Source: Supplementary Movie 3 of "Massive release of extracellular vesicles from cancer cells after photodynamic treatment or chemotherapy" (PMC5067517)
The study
The authors treat cultured human prostate cancer cells (PC-3) with photodynamic therapy, in which a photosensitizer drug (Foscan, m-THPC) is taken up by the cells and then activated by light, or with the chemotherapy drug doxorubicin. They test how these treatments affect the cells and whether they change the release of extracellular vesicles.

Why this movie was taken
It follows living cells in fluorescence after the photodynamic treatment, alongside bright-field movies of similar cells. PC-3 cells were loaded with 0.5 µM Foscan for 2 hours, kept overnight, and had their membranes stained with the fluorescent dye PKH (orange, shown here in greyscale) just before light exposure (5 s at 470 nm in the methods). Single-panel time-lapse; the printed label "1 hour after exposure" is fixed, not a running clock. Playback is stated as accelerated 100 times; the frame interval is not given. No scale bar is visible in the frames shown. There is no untreated cell panel.

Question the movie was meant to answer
About 1 hour after light exposure, where is PKH fluorescence found, in the cells and in the surrounding medium, and how does it change or move over time?

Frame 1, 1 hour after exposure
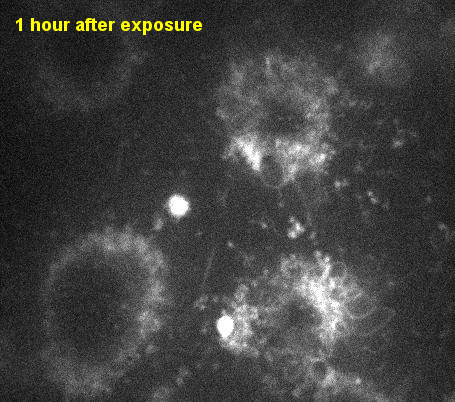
These are PC-3 prostate cancer cells whose lipid membranes carry PKH, a dye with long hydrocarbon tails that anchor it in the bilayer. It starts mostly at the cell surface and follows membrane wherever it goes: inward by endocytosis, or outward on blebs and shed vesicles. Healthy cells keep their surface tied to the actin cortex and release few large vesicles. Foscan is known to accumulate in cellular membranes, including the ER and Golgi; once lit, it makes singlet oxygen that oxidises nearby lipids and proteins. The movie asks where that injured membrane ends up.

About an hour after light, the cells look damaged. Two have coarse, granular PKH signal massed around a darker central region, probably the nucleus, which suggests that much of the dye sits in internal membranes. Thin-walled, dim-centred spheres bulge from their edges, as expected of blebs whose membrane has lifted off the cortex. Other cells appear as broad, hazy rings, either rounded and swollen or partly out of focus. Puncta and small clusters between cells could be released vesicles, membrane left on the substrate or dye aggregates; the two intensely bright bodies could be compact cell fragments or PKH aggregates. A faint straight strand resembles a retraction fibre. Without an untreated panel, light cannot yet be named as the cause.

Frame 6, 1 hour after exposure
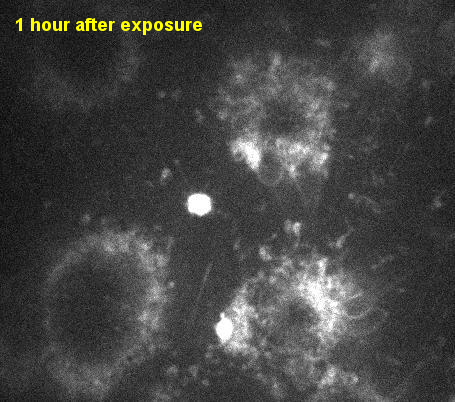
PKH-labelled material between the cells is mostly mobile, while the cells hold their places. The small puncta and short chains keep changing position and grouping with no shared direction, as expected of particles jostled by Brownian motion and weak currents in the medium. This makes my earlier idea of membrane left on the substrate unlikely for most of them, but they could still be vesicles, debris or dye aggregates. One cluster near the lower granular cell changes shape yet stays nearby, so it may be tethered. The isolated bright body wanders back and forth and is therefore free or loosely held; the other remains attached to its cell. The straight strand also persists, fitting an anchored retraction fibre.

The main blebs stay at the same cell edges with only modest changes in outline. Blebs with a working cortex usually retract within minutes, so their persistence may reflect weakened actomyosin, though the frame interval is unknown. No vesicle is clearly seen pinching off.

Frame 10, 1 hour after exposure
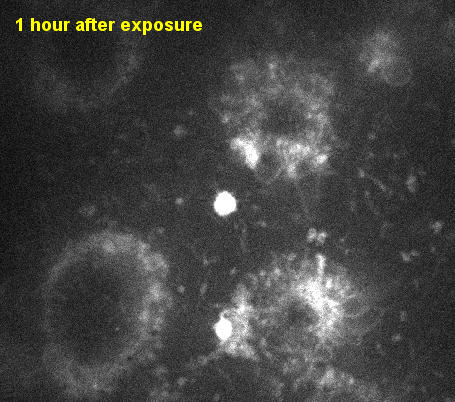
The granular cells keep their PKH-labelled membrane in place while particles around them go on moving, so the label outside is largely uncoupled from the cells. The isolated bright body now moves steadily, by about its own width, away from the large hollow cell and into the gap between the two granular cells, rather than back and forth. This net shift suggests slow drift added to Brownian motion, though a short directed run can also occur by chance.

Smaller puncta rearrange too quickly to follow individually: the cluster near the lower cell is lost, then a pair appears nearby. My suggestion that this cluster is tethered is therefore weakened. The new pair lies just off the tip of a faint, tapering sac that hangs from the upper cell and keeps its place, probably a thin-walled bleb or membrane sheet, but contact is not shown. The straight strand dims and looks broken yet keeps the same line, as expected of a retraction fibre anchored to the substrate.

Both granular cells keep their coarse internal signal. The upper cell's bleb persists with a less rounded outline, the lower cell keeps its thin-walled loops, and no bleb visibly detaches.

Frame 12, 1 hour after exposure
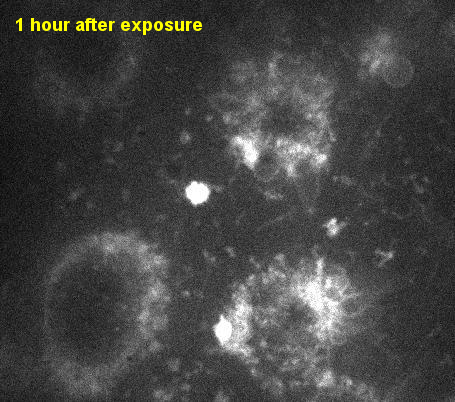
The lower granular cell begins to lose two large, thin-walled loops of PKH-labelled membrane that it has carried on its outer edge since the start, probably blebs. The larger loop fades and the inner one becomes smaller and closer to the cell. Retraction or collapse would do this; the larger loop could also have moved out of focus. No sphere is seen floating free. Weak retraction, which I proposed earlier, may therefore not hold for every bleb.

The isolated bright body barely shifts at first, then moves quickly away from both granular cells, reversing its last run; this weakens my suggestion of slow, steady drift and fits random motion or changing local currents. A faint particle stays beside it during the move, so the two may be stuck together. The pair near the lower cell shifts sideways and looks like one compact cluster, probably by sticking or turning end-on. Oxidised membranes and PKH aggregates could both be adhesive, so clumping does not identify these particles as vesicles.

The lower cell keeps its coarse internal signal and short spike. The upper cell's bleb stays, and the small neighbouring cell's thin-walled sphere is clearer but still beside it, so no bleb is seen becoming a free vesicle.

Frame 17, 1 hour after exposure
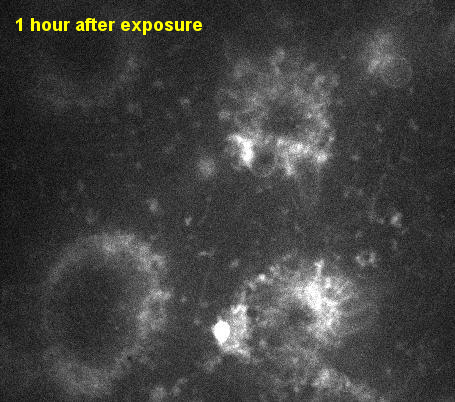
The lower granular cell finishes losing its large thin-walled loops: the inner one keeps shrinking into the cell edge, and only faint radial streaks remain where both had bulged. This fits blebs that retract or collapse and leave folds or fine attachments, although a change of focus could contribute. Elsewhere the cells hold their PKH-labelled membrane, and the upper cell's bleb is rounder, its tip drawn in, and still attached.

Free material moves in depth as well as sideways. The isolated bright body drifts toward the upper granular cell, shrinks and fades to a dim haze. The bright body attached to the lower cell stays intense, so bleaching is unlikely; the free body has probably left the focal plane, though break-up cannot be excluded. Its earlier companion particle no longer follows it, which weakens my idea that they were stuck together.

The compact cluster near the lower cell persists, then loosens and disappears from its place; a smaller punctum farther out may be a remnant. The lower cell's edge nearer the attached body now appears as a beaded row, perhaps small blebs, endosomes or adherent particles. A punctum briefly appears off its spike, but release cannot be told from passing debris.

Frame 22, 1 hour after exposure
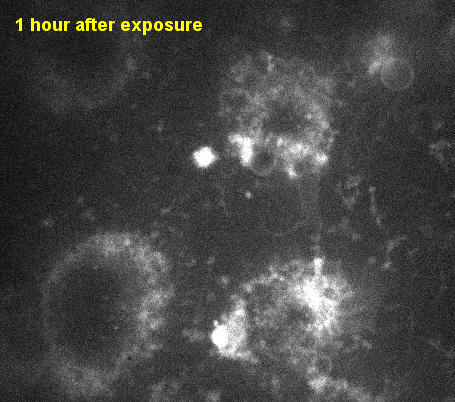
The bright free body survives intact: it snaps back into focus beside the upper granular cell, where only haze had been, and is compact and intense again. That makes the break-up I had left open very unlikely and supports movement in depth. It then only jitters near that cell without a lasting heading, so it may be loosely held there or simply diffusing. Its intensity fits densely packed PKH, either in a membrane fragment or in a dye aggregate.

The lower granular cell slowly changes shape. Its attached bright body, with the granular lobe beside it, slides outward by about a third of the body's width, while the dim zone between lobe and nucleus widens. The lobe may be loosening, or the adhesions on that side may be yielding.

Other PKH-labelled material in the medium keeps reshuffling, now including a beaded strand and a loose ring-like cluster beyond the gap between the granular cells. These could be membrane threads carrying vesicles or particles stuck in chains. The lower cell's spike persists with a knobbed, changing tip, and faint material ends up in line beyond it toward the upper cell. This may be a beading membrane tether, but shedding is not shown. The blebs on the upper cell and the small neighbour remain attached, which suggests poor cortical retraction there.

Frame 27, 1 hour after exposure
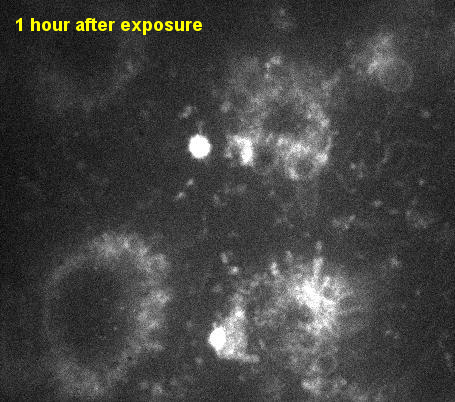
The cells still hold most of their PKH-labelled membrane, while the free material keeps joining and parting. The bright body stays beside the upper granular cell, shifting back and forth over about its own width. This limited wandering modestly favours loose holding, perhaps by a thin tether or sticky damaged membrane, over wholly free diffusion.

The beaded strand and ring-like cluster beyond the gap do not last. A compact cluster appears at that side of the gap, persists briefly, then is lost as looser chains appear nearby. These groupings therefore seem weak, or tumble and drift through focus.

The lower cell's spike persists, and puncta gather near its tip and along the adjacent edge; one ends just beyond the tip, separated by a dim gap. It could be a bead on a tether, a newly shed vesicle or passing debris, since no pinching-off is seen.

On the upper cell, a second thin-walled sphere becomes clearer beside the first, through bleb growth or better focus. Both stay attached.

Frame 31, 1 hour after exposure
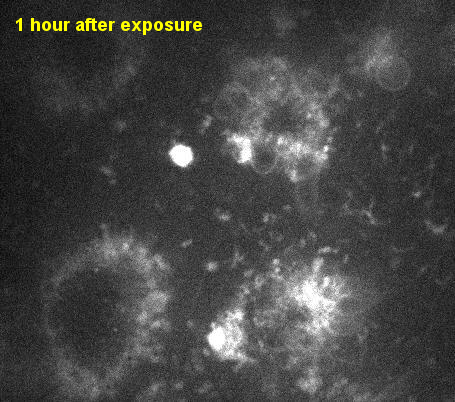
The upper granular cell shows a new, large thin-walled sphere on its flank facing the free PKH-labelled body: its rim becomes distinct only at the end of this interval, and it spans about a third of the cell's width. A bleb inflating there would look like this, as would one rising into focus. The cell's older thin-walled sphere gains a sharper rim, with the long-standing faint sac near it; none is seen detaching.

The free body moves away from this cell by nearly its own width, so the loose tether I favoured now looks less likely, although a long, slack one could still allow this. It also dims and then regains full intensity while moving outward, which again fits a dense particle bobbing through focus.

The lower cell keeps its spike, but the punctum beyond the tip does not keep a fixed spacing: the tip first looks bent and knobbed, then the separate bead is lost, and a short strand later lies across the tip. A flexible, beaded tether or passing debris explains this better than one clear shedding event. More puncta end up between the granular cells, and curved or branched pieces appear beyond the gap, probably chains or membrane threads; their number elsewhere shows no clear rise, so drift into focus explains them as well as new release.

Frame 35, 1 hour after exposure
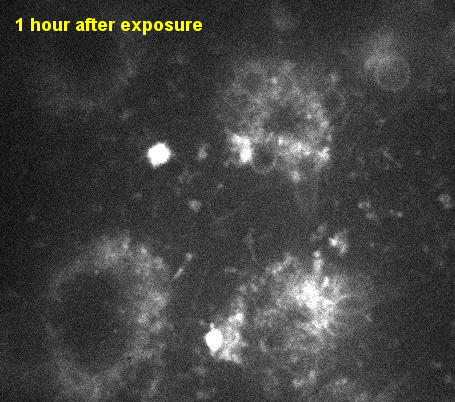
The upper granular cell's blebs change while the main cell bodies shift only slightly. The large sphere on its flank facing the free body stays clear and then fades, and a smaller thin-walled sphere appears on the opposite flank, toward the small neighbouring cell. In other cells a working cortex retracts blebs within about 1–2 minutes [PMC4632591], so some retraction could remain here, but movement through focus is equally possible and the frame interval is unknown. The older bleb stays attached.

The PKH-labelled material outside keeps turning over. The bright free body creeps along, then hops farther from the upper cell, so it now lies nearly two of its own widths beyond its earlier jittering spot. That makes a tether to this cell still less likely and favours diffusion with local flow.

Fine threads briefly show between the granular cells: one trails from a clump toward the lower cell's edge, then a different curved strand lies near that edge. They could be thin membrane tethers or floating filaments, since none keeps its place. A compact bright cluster gathers just outside the lower cell's persistent spike, but it builds up beside the tip without visible pinching-off, so capture or drift into focus explains it as well as shedding.

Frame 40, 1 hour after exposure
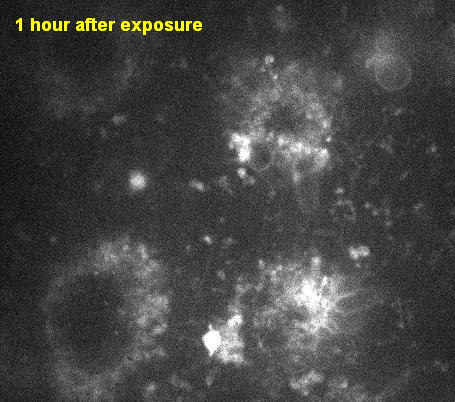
The lower granular cell gives the best candidate so far for PKH-labelled membrane leaving a cell. The cluster at its spike first joins the tip as one continuous beaded strand, then branches beyond it, and finally pulls away as a compact, two-lobed clump with a clear dark gap, leaving a shorter, knobbed spike. A beading membrane tether could break this way, especially if photo-oxidised lipids weakened it. However, the clump had gathered outside the tip earlier, so brief sticking and release of passing debris remains equally possible.

The bright free body drifts on toward the large hollow cell, then dims to a soft haze and partly recovers, again moving through focus. Between the cells, short beaded strands keep forming and dispersing. A thin loop at the lower cell's edge is too brief to call a bleb.

The upper cell's older bleb and fainter sac stay attached. Both of its flank spheres are now lost, the large one first and the smaller one after it. No free sphere appears in their place, so they were probably retracted or left focus rather than shed. New puncta beside its bright patch have no visible origin.

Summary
PKH anchors in lipid bilayers and reports where membrane goes. Foscan also enters membranes, mainly ER and Golgi in breast cancer cells [PMC2376781], and when lit it makes singlet oxygen that oxidises nearby lipids and proteins. The label stays at 1 hour after exposure, so I can give only order, not elapsed times.

Throughout, two PC-3 cells keep coarse internal PKH signal around a dark, probably nuclear, region, while others appear as hazy rings. Their blebs behave differently. The lower cell's two large thin-walled loops, clear through frame 10, shrink or fade by frame 17 and leave radial streaks. The upper cell's oldest bleb shortens but persists; two more spheres appear on its flanks around frames 31–35 and are lost by the end. The small neighbour's sphere sharpens and widens by about a quarter. The lower cell's attached bright body and adjoining granular lobe move outward by about the body's own width. In the medium, puncta and strands join and part, while straight fibres keep their place. The free bright body wanders, lingers near the upper cell mid-movie, then departs and dims as it leaves focus. Late on, a clump separates from the lower cell's spike.

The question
The movie answers this partly. PKH lies in coarse internal structures, in dim bleb walls and on mobile particles in the medium. The cellular pattern changes slowly, whereas external material moves and regroups constantly. The number of visible puncta in the medium shows no clear rise, so release may have largely happened earlier, or loss through focus may balance it. No bleb is seen detaching; the clump at the spike is the best shedding candidate, but it could be passing debris. PKH alone can form particles of vesicle size [PMC7293335], so fluorescence does not prove vesicles. This movie has no untreated cells. A companion recording of collected medium, however, shows roughly ten or more PKH-labelled spots per field after treatment and about one without it, which supports dependence on treatment if staining and settings matched.

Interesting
1. Blebs collapse on one cell while a neighbour's sphere appears to grow. Cortical repair may differ with the local dose of damage, or some blebs may simply cross the focal plane. I am confident of the loss of the lower cell's loops, less so of its cause. Z-stacks with actin and membrane labels, with and without myosin inhibited, would test this.

2. The lower cell's spike has a beaded, changing tip, and radial streaks replace its loops from about frame 17. These could be membrane tethers that bead and break, folds of collapsed blebs, or retraction fibres. My confidence is low. Fast volumetric imaging could tell them apart and catch scission, with untreated, light-only and drug-only controls.

3. The attached bright body and its granular lobe move outward while the cell's opposite, brightest side draws inward slightly. The lobe may be loosening or fragmenting, or the cell may be contracting with that side still anchored. I am fairly sure of the shift but not of the mechanism. Longer imaging with a cytosolic dye, a cell-death marker and a PKH-only control would show whether the lobe separates and whether the body is cellular or dye aggregate.

